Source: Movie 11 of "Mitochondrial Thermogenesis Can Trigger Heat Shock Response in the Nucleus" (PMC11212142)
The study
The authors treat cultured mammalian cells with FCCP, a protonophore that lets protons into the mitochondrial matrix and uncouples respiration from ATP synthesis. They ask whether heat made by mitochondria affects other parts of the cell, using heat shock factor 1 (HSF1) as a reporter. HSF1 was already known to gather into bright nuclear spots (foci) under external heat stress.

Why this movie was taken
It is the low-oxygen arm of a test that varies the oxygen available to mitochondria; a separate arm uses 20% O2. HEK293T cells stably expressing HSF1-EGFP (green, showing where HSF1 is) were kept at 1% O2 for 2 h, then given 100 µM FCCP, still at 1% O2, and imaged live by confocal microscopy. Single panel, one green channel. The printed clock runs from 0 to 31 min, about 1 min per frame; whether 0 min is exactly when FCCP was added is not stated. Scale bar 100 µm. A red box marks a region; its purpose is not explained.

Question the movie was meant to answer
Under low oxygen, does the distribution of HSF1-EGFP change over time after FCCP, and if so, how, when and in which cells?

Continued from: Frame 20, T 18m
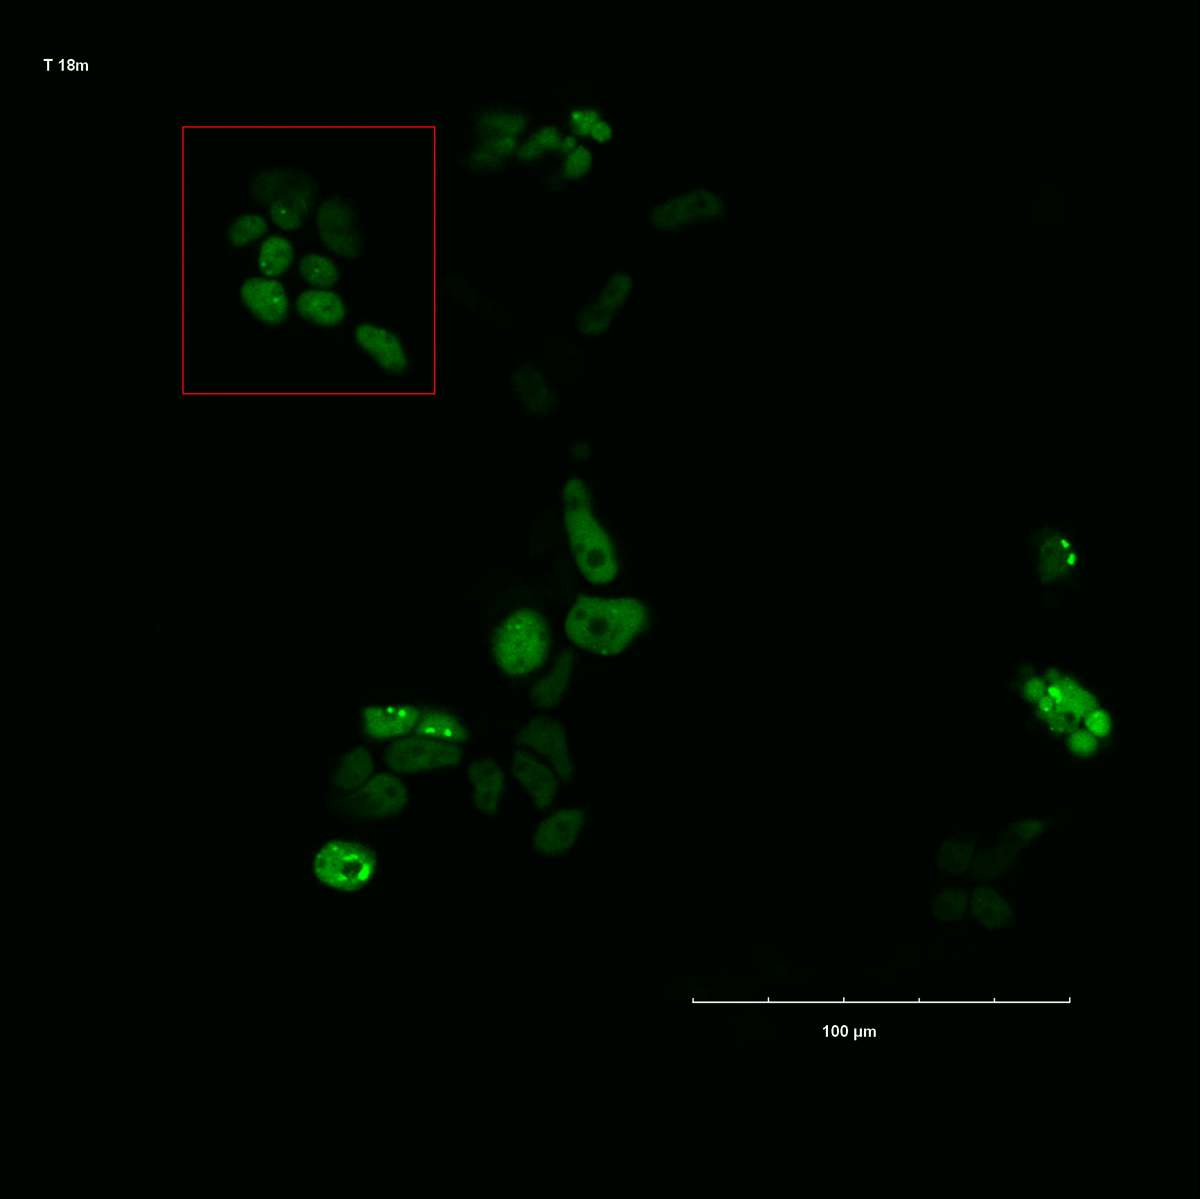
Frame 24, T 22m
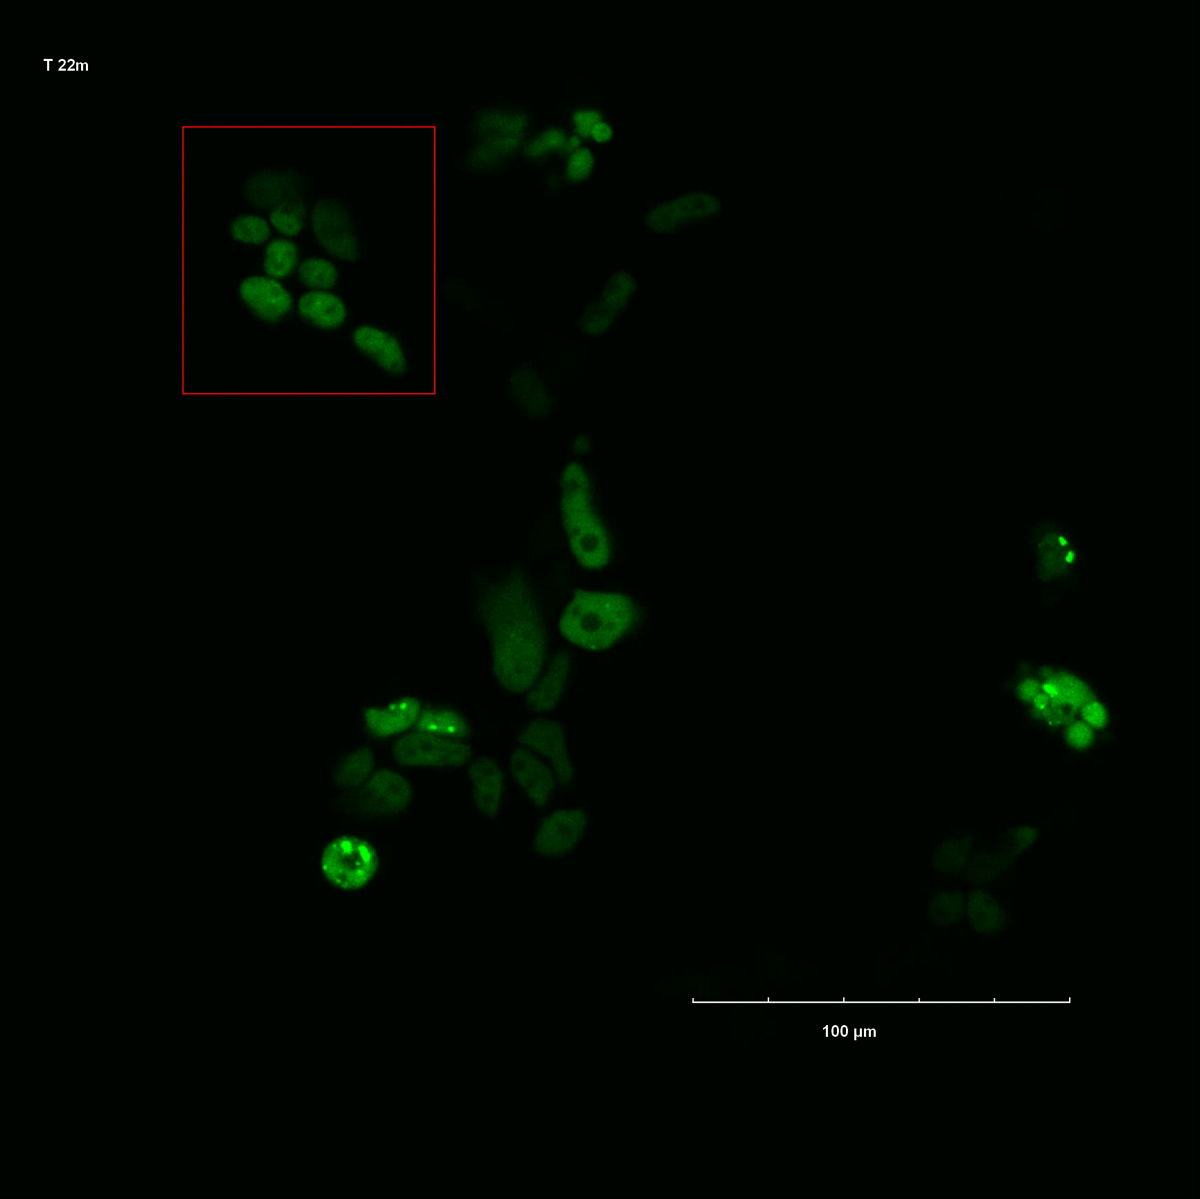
HSF1 is returning to a mostly diffuse state in the boxed cells, with their remaining foci fading to faint spots or mottling by 22 min. Because many of these nuclei keep a similar outline and diffuse signal, release from chromatin now seems more likely than a focus shift alone, although one section cannot prove it. The two bright neighbours retain foci, smaller in the left one, so recovery is cell-specific. A plausible reason is that uncoupled respiration runs short of oxygen and heat stress falls, but chaperone recapture would look similar.

The initial responder's clumps persist from 18 to 22 min, so the earlier jump was not a one-frame artefact; they rearrange as its nucleus rounds up, possibly reflecting severe stress.

The probable metaphase cell elongates rapidly at 19-21 min, and its HSF1-EGFP dims and spreads into a smooth extension. Without separated chromosome masses or a furrow, blebbing, swelling or altered adhesion seems likelier than division. The elongated cell and most dim nuclei stay diffuse.

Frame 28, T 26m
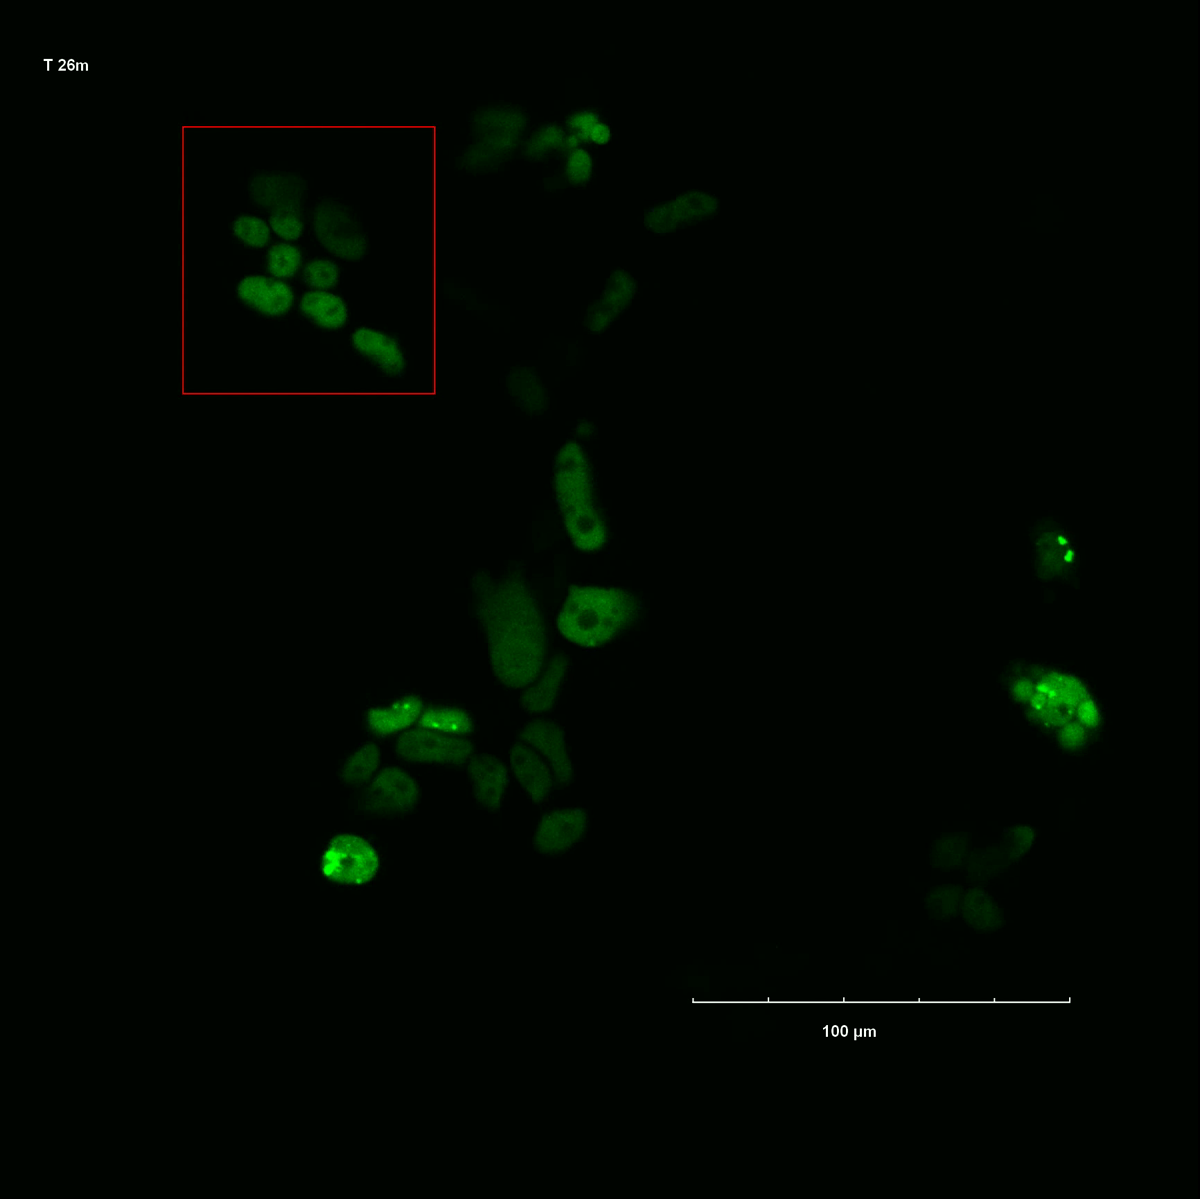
HSF1 is settling into a mostly diffuse state in the boxed cells even though FCCP was not reported to be removed. By 26 min their nuclei are nearly smooth, and several show dark nucleolus-like holes again, so the section still passes through nuclear interiors. Their diffuse signal has not fallen, which favours HSF1 leaving chromatin over bleaching, though foci outside the plane remain possible. In purified systems, Hsc70 and DnaJB1 can strip HSF1 trimers from DNA (PMC7360973), so chaperone feedback is a plausible cause. The angular cell keeps only faint specks.

Recovery remains incomplete: the two bright neighbours still carry small foci, which suggests that stress or HSF1 release differs between cells. The dim cell above the fragmented one, an early responder, keeps two intense bodies while its diffuse signal looks weaker. HSF1 may be trapped there in long-lived assemblies, or the cell may be damaged.

The initial responder's clumps sweep together around its central nucleolus-like hole to one edge, probably because the nucleus rotates. The fragmented cell also keeps rearranging, consistent with dying. The probable metaphase cell stays smooth and undivided, and the elongated cell and most dim nuclei are diffuse, with no new wave of responders.

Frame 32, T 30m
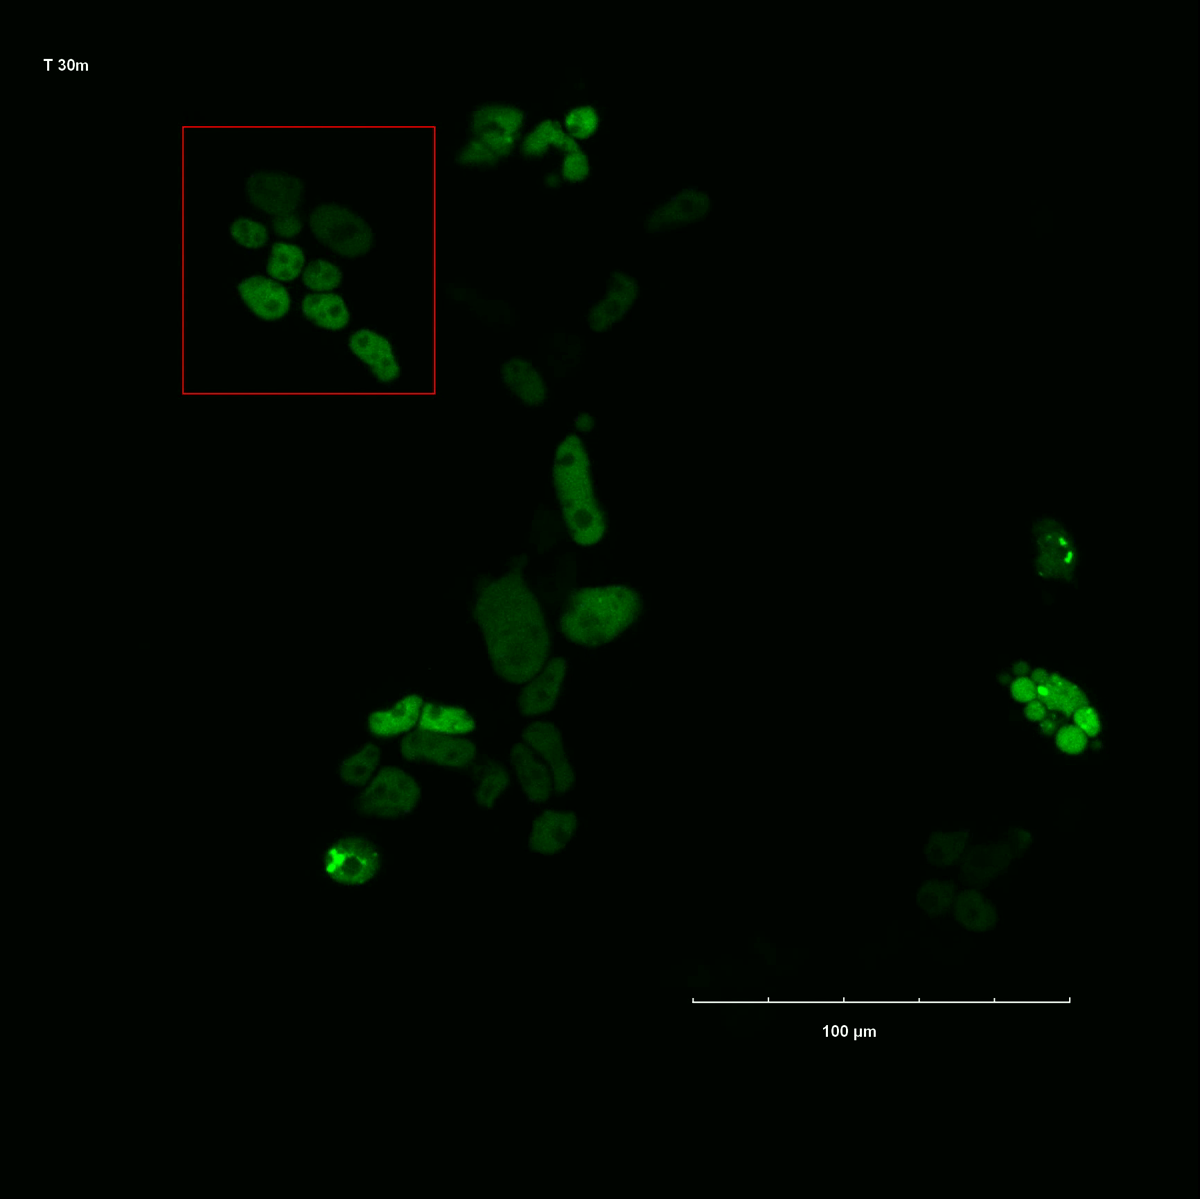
HSF1 in the boxed cells is now almost entirely back in the diffuse nuclear pool, and the evidence for release from chromatin is stronger. The optical section shifts between 27 and 28 min to a level resembling that at 10-11 min: the bright group beside the box sharpens again and the angular cell's large nucleolus blurs. At that earlier time the boxed nuclei were full of foci; now they show clear nucleolus-like holes and no distinct foci. Foci merely hidden from view are therefore an unlikely explanation. The dim nucleus near the box and the elongated cell, focal at 10-11 min, are now smooth too.

The two bright neighbours lose most of their distinct spots at the same step, so their apparent recovery is partly optical; they were already weakening. The initial responder keeps its edge clumps, the dim cell keeps its two bodies with an extra speck in view, and the bright group still has a focus, so release is not universal.

The fragmented cell shows smooth, round blebs, consistent with dying. The former rounded cell is a smooth, enlarged body with a darker area, perhaps undivided chromatin. At 1% O2, then, HSF1 condensation was early, partial and largely transient. Falling uncoupled respiration and heat could explain that, but chaperone feedback could too, and only the 20% O2 arm can help separate them.

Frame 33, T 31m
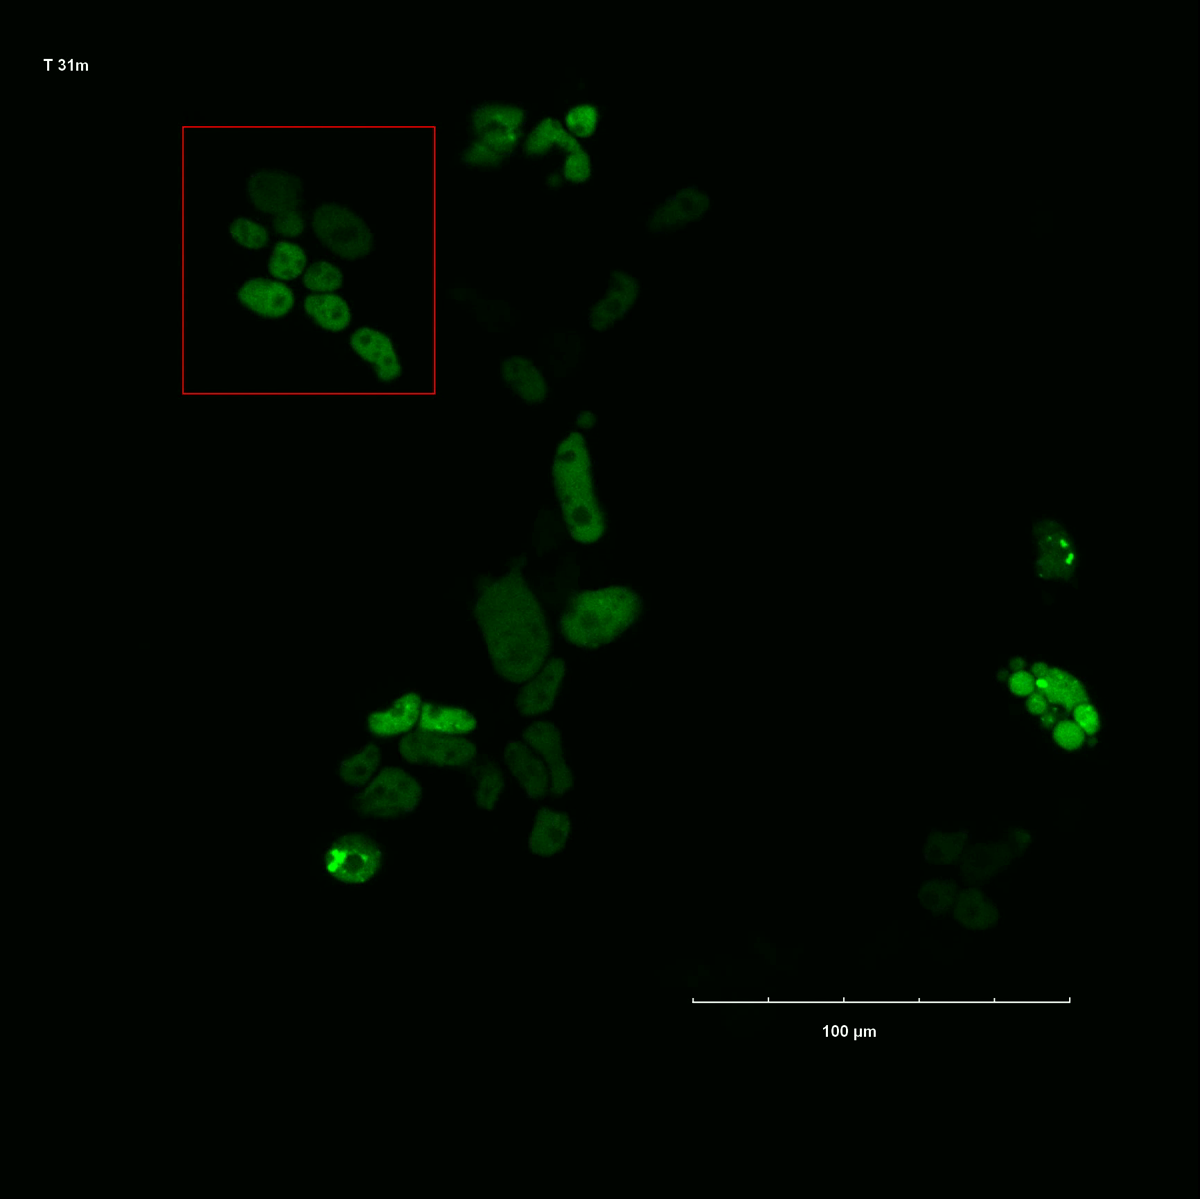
HSF1 does not visibly redistribute in this last minute. The boxed nuclei stay diffuse with clear nucleolus-like holes, and no cell starts a new wave of foci. Small changes in nuclear outline, including in the largest boxed nucleus, bring no distinct foci into view, so the released state looks stable at this plane, though one more minute adds little.

The two bright neighbours remain patchy, with weak bright spots, so their HSF1 may not be fully released. The initial responder's edge clumps and the dim cell's two bodies also persist, which shows that bright assemblies are still detectable and makes general signal loss a poor explanation for the smooth boxed nuclei. The fragmented cell keeps its blebs and its intense body, consistent with ongoing death.

The movie therefore ends with early foci largely lost in the boxed cells but not everywhere. It does not show whether oxygen shortage, less mitochondrial heat or chaperone feedback ended the response.

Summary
HSF1 senses protein damage: in other work, stress frees it from chaperones to trimerise, bind DNA and gather into nuclear foci. FCCP makes mitochondria burn fuel as heat, which requires oxygen. At 0 min, HSF1-EGFP is diffuse in most nuclei, apart from an already focal cell and a probably dying one. By 1-3 min, HSF1 condenses in two bright lower neighbours, most brighter boxed nuclei and one dim cell, too fast for new synthesis to be the likely source. Foci grow by 7 min, and slower cells, including the elongated cell and several dim nuclei, show small foci by about 10 min. From 14 to 18 min the boxed foci weaken; by 22 min they are nearly gone, and at 26-31 min those nuclei are smooth with clear nucleolus-like holes. HSF1 has probably left chromatin there, through falling heat stress, chaperone recapture or both. The two neighbours keep shrinking foci to 27 min but are only patchy after a focus shift; the initial responder and the dim cell keep bright assemblies to the end.

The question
Yes: at 1% O2, HSF1-EGFP moves from diffuse to focal in a subset of cells, then largely returns to diffuse in the boxed group. Frames at 0, 3 and 7 min show onset clearly; 18, 22 and 31 min show the loss. The boxed diffuse signal does not fall, and the last frames resemble the optical level of 10-11 min, when foci were strong, so bleaching and focus are poor explanations. Duration is less certain elsewhere, because focus shifts at 9-10, 11-12 and 27-28 min hide or reveal foci and the time of FCCP addition is unstated. The movie does not establish cause. HEK293 respiration is half-maximal near 0.05-0.06 kPa O2 (PMC7072730), against about 1 kPa at 1%, so uncoupled respiration may continue unless oxygen at the cells falls lower; ATP loss, acidification or hypoxia itself could contribute. Whether low oxygen weakens or shortens the response requires the 20% O2 arm.

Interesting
The dim cell above the fragmented one responds as early as the bright cells but does not recover. It is smooth at 0 min, has paired edge spots by 2 min and two intense bodies from 12 min, which persist as its diffuse signal weakens. HSF1 may be trapped in long-lived assemblies, or the cell may be damaged. Confidence is moderate; z-stacks, FRAP and a viability dye would test this.

Neighbouring cells respond to different degrees: the angular cell forms several foci, its similarly bright elongated neighbour only one, in view at 10-11 min, and the dim cell bright ones, so reporter level alone does not set the response. Mitochondrial activity or chaperone reserve might. Single sections undercount weak responders; z-stacks with temperature and membrane-potential probes in the same cells would help.

The probable metaphase cell forms no stable foci, then enlarges and dims after 19-21 min without visible division. HSF1 is excluded from mitotic chromosomes in mouse stem cells (PMC10250243), and ATP loss could disrupt mitosis. Confidence is low; a histone marker with longer z-stack imaging would test it.

